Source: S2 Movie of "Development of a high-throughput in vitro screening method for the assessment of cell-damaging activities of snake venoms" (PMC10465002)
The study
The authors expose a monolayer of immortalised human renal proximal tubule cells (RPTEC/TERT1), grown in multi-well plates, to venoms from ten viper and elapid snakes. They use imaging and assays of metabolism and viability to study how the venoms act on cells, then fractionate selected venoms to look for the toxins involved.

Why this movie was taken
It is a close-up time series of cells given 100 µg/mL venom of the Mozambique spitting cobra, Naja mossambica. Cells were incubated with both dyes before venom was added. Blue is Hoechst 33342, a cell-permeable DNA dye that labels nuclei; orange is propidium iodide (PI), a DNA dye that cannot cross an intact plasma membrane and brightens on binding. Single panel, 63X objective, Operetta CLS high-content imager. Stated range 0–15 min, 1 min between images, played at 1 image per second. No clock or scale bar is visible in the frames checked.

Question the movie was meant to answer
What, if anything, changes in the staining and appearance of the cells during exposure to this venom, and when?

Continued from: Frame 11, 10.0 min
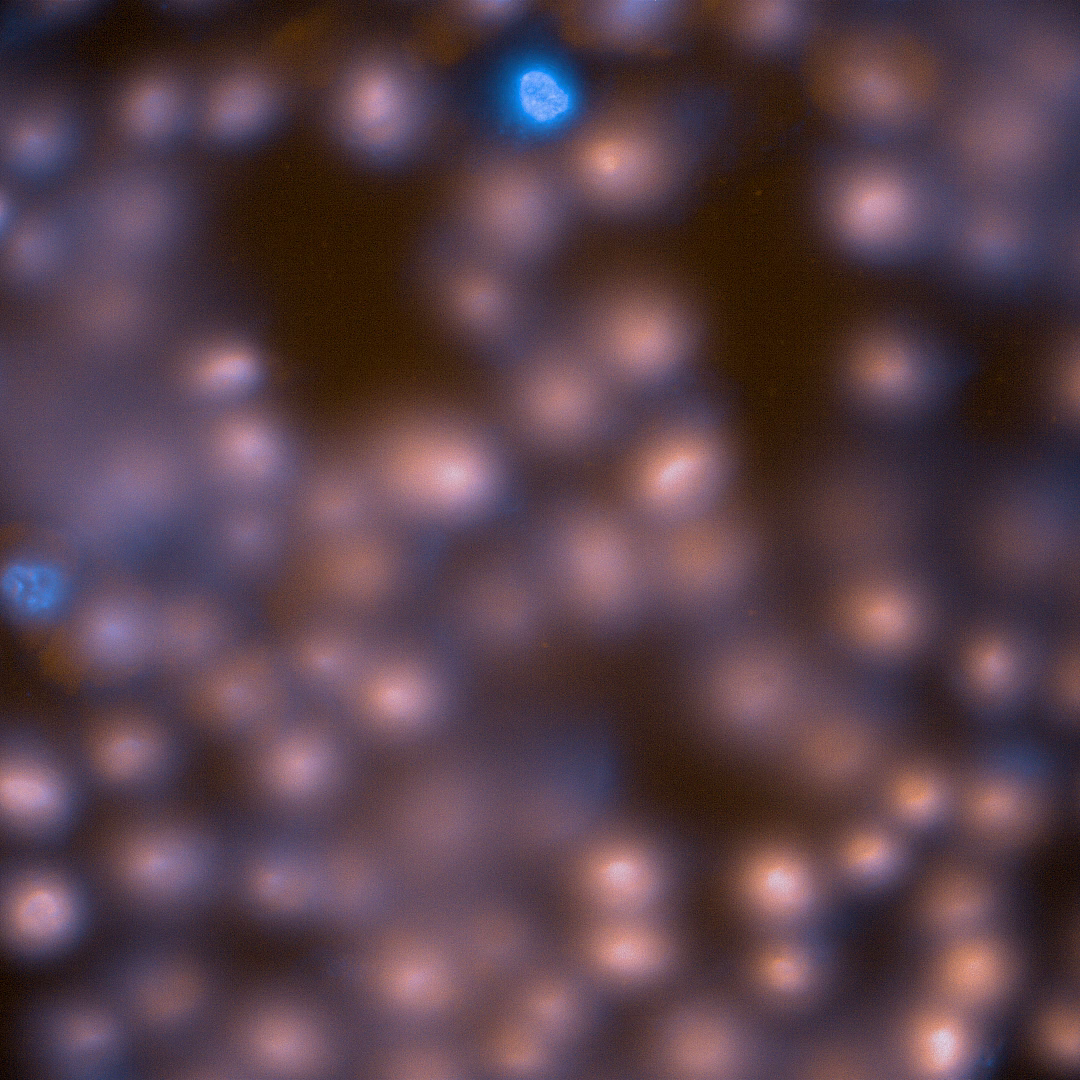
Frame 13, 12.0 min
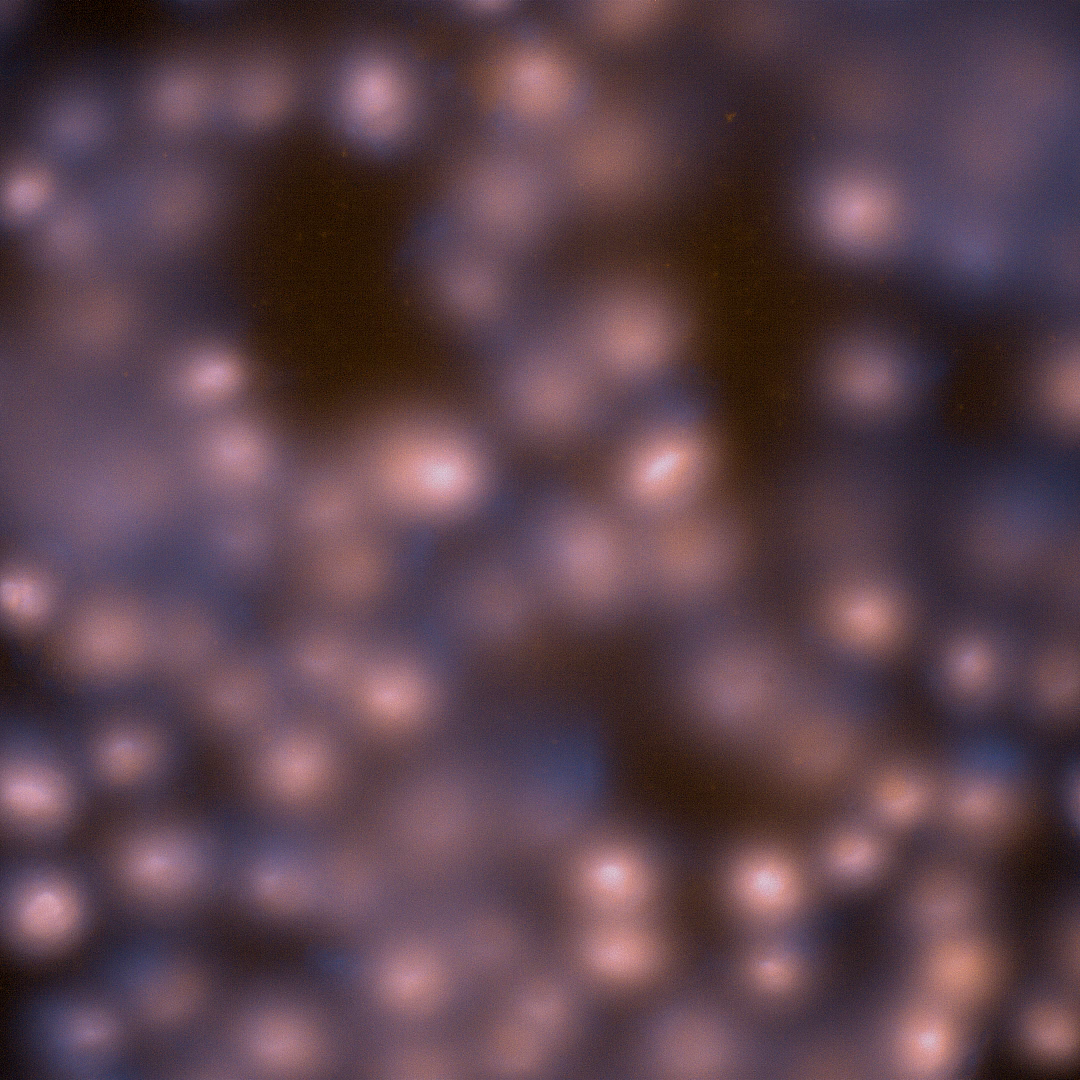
The venom has now breached the last clearly PI-excluding cell, so no recognisable nucleus in this field remains protected by an intact membrane. The cell whose nucleus had contracted by 10 min lost Hoechst brightness and blurred by 11 min, with PI around it, then had a PI-labelled nucleus by 12 min. This repeats the sequence of the row that failed earlier, so contraction is a likely prelude to leakage in several cells. The outermost cell of that row also completed its failure: its nucleus carried PI by 11 min, with bright spots that may be nucleoli or dense chromatin. A few diffuse Hoechst-channel patches remain. The one beside the lower gap traces back to granular cytoplasmic signal next to a nucleus that was leaky by 2 min, so it is not a surviving nucleus.

The dead layer is still deforming, but more gently. Many nuclei shift by about a quarter of their diameter, in different directions across the field, while some stay put, which argues against simple stage drift. Residual cytoskeletal tension or fluid flow probably moves loosened cells; active contraction is hard to sustain once ATP leaks out. Nuclei blur rather than visibly fragment, consistent with lytic death.

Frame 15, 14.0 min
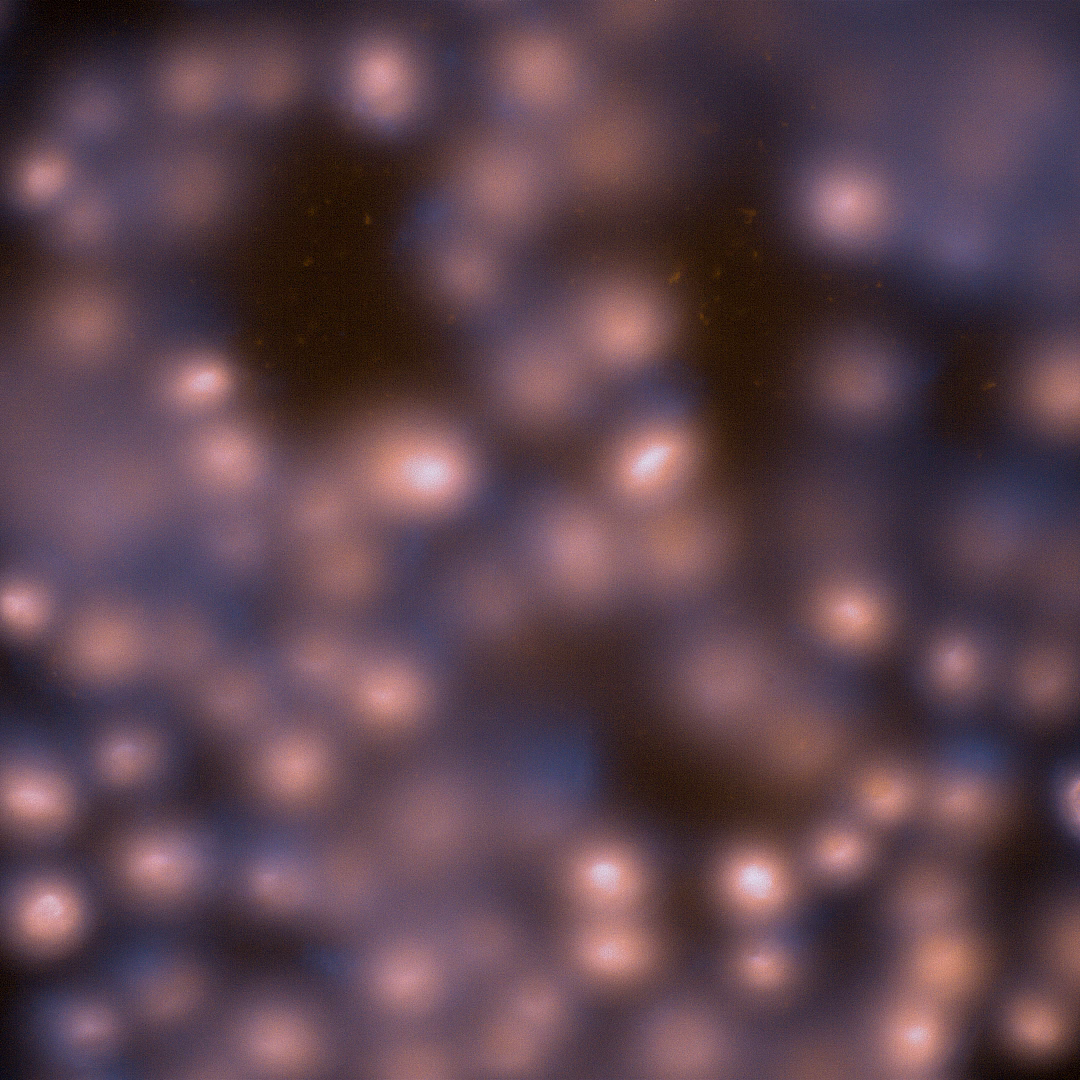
The venom has largely finished its breach of this monolayer, and the cells now behave as passive remains. No clearly PI-excluding nucleus returns, so I see no resealing. Several nuclei gain a little PI brightness, especially some along the lower gap, probably as dye equilibrates with DNA, although small focus changes could contribute. At the field's edge, the creeping layer has drawn a nucleus further into view. Its visible rim already carried PI at 12 min and carries more now, so nothing shows that it failed late. A few diffuse Hoechst-rich patches persist without becoming recognisable nuclei.

The layer is still creeping: nuclei on one side move inward by about a fifth of a diameter, those in the opposite upper corner move toward them, and lower cells beside that corner stay put. This fits relaxing residual tension in a partly anchored sheet. The newly drawn-in nucleus has a sharp rim while most others are blurred, so the blur is not a loss of focus across the field; the blurred nuclei probably sit at other heights. Fine PI-bright specks in the gaps are probably cell debris. The nuclei remain compact, without visible fragmentation.

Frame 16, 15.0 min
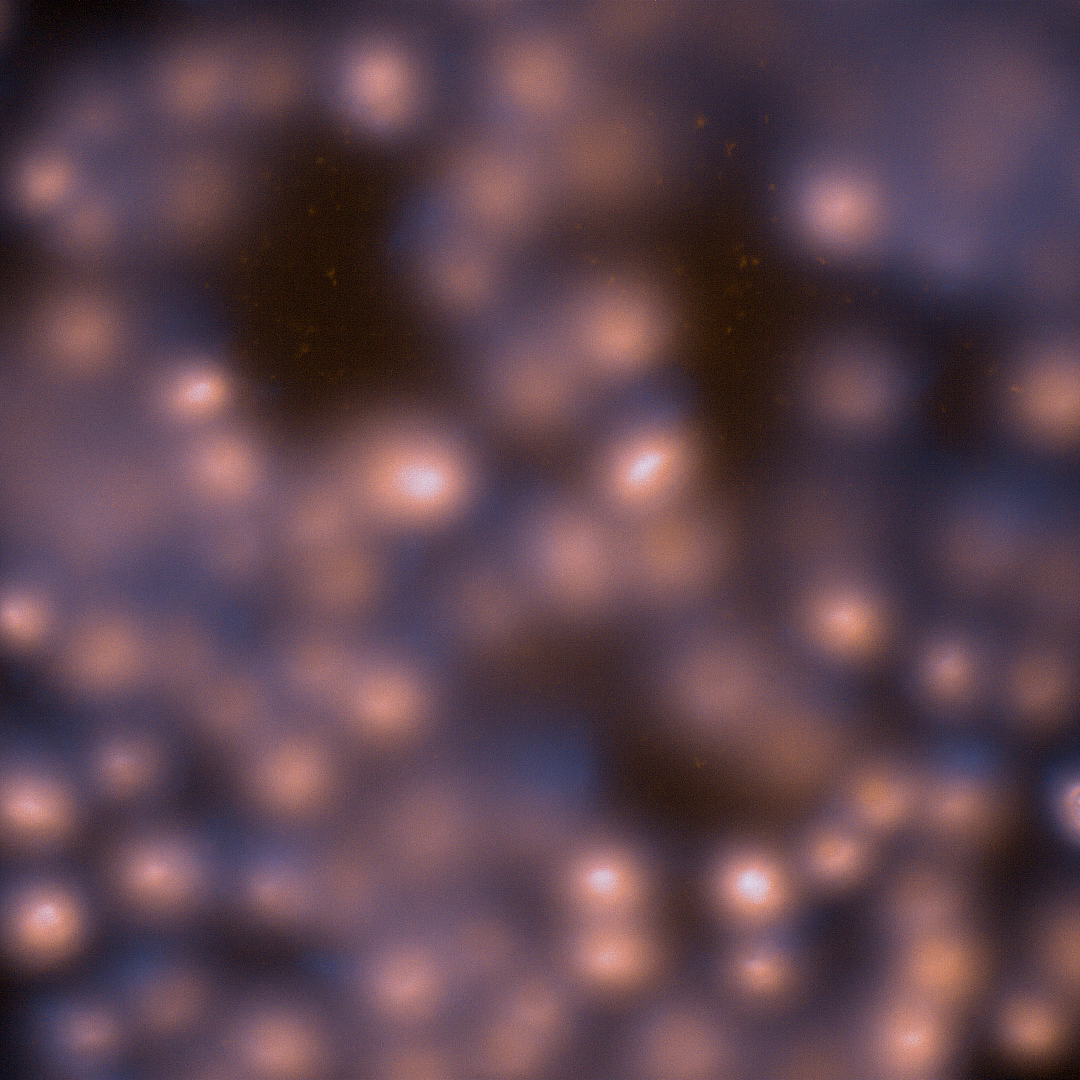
The monolayer has reached its endpoint: no nucleus clearly excludes PI, none regains exclusion, and none visibly fragments. Many nuclei look slightly more PI-dominated than a minute ago, probably because PI is still equilibrating with their DNA while Hoechst is displaced, quenched or bleached.

Nuclei move only about a tenth of a diameter or so, mostly in a shared direction. Whole-layer settling or stage drift could explain most of that, so this minute adds little evidence for residual tension. The PI-bright specks in the gaps have rearranged while the nuclei largely kept their pattern, so they are probably loose debris in the fluid.

Overall, permeabilisation was under way by 1 min, spread from several foci and was nearly complete by 10 min. Sheet movement ran alongside it, opening the first gap by 2 min, and slowed after 10 min. Nuclei that could be followed in focus contracted just before or as their cells leaked. This fits rapid lytic killing, probably by cytotoxins aided by phospholipases A2, although whole venom cannot identify the responsible toxin.

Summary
Renal epithelial cells survive behind an intact plasma membrane. Naja mossambica venom destroys that barrier, probably through cytotoxins and phospholipases A2 known from other work. Hoechst marks every nucleus, whereas PI enters only cells whose membrane has failed. At 0 min, one cell and a neighbouring area at the field's edge were leaky. By 1 min a cluster of cells had failed, and by 2 min a distant elongated cell had too. New foci opened by 4 min and merged by 6 min. Of about 83 nuclei initially excluding PI, 51 still did at 4 min, 34 at 6 min, 15 at 8 min, one clearly at 10 min and none at 12 min. PI typically stained the cytoplasm first and the nucleus one to two minutes later, while Hoechst dimmed. Nuclei that could be measured contracted just before or during leakage. Leaky cells blurred, and parts of the layer retracted from 2 min on, leaving gaps. Through 15 min no cell visibly resealed and no nucleus visibly fragmented, consistent with rapid lytic death.

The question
The cells changed from PI-excluding to almost uniformly PI-positive. Recruitment was evident by 1–2 min, covered most cells by 6–8 min and was essentially complete by 12 min. Their nuclei shrank and lost Hoechst brightness and sharp texture, and gaps opened between groups of cells. At 8 min sharp, bright intact nuclei lay beside blurred, dim leaky ones, so neither focus drift nor bleaching alone explains the change. The movie answers what changed and when clearly for this field, best in the 0, 2, 8 and 12 min frames; 15 min shows the endpoint. It answers cause only partly: no untreated control is shown here or in the companion movie, the delay between venom addition and the first frame is unknown, and whole venom cannot identify the toxin.

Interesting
First, failure spread from separate foci into adjacent cells. Among 62 cells followed, neighbours failed closer together in time than chance predicts, even after a field-wide trend was removed. Dying cells may expose neighbours' basolateral membrane or release harmful lipids, but uneven venom delivery could look similar. I am confident of the clustering and unsure of its cause. Track failure times under uniform flow, with labelled venom and a phospholipase A2 inhibitor.

Second, the layer retracted as groups, carrying at least one PI-excluding cell along. Cells probably lost substrate anchorage before cell–cell attachment; in the companion movie a connected sheet also folds away, but under a different venom, Echis ocellatus. The group movement is fairly certain, the mechanism less so. Image adhesion and junction markers in z-stacks, with and without myosin or metalloproteinase inhibitors.

Third, three nuclei, including the last survivor's, shrank by about a fifth to a third while still excluding PI, and two others lost roughly 40–60% of their area as their cells began to leak. Calcium or ion imbalance may precede gross leakage. Confidence in the contraction is moderate, because few nuclei stayed in focus, and low in the cause. Measure nuclear volume, calcium and PI together in many cells, with and without extracellular calcium.

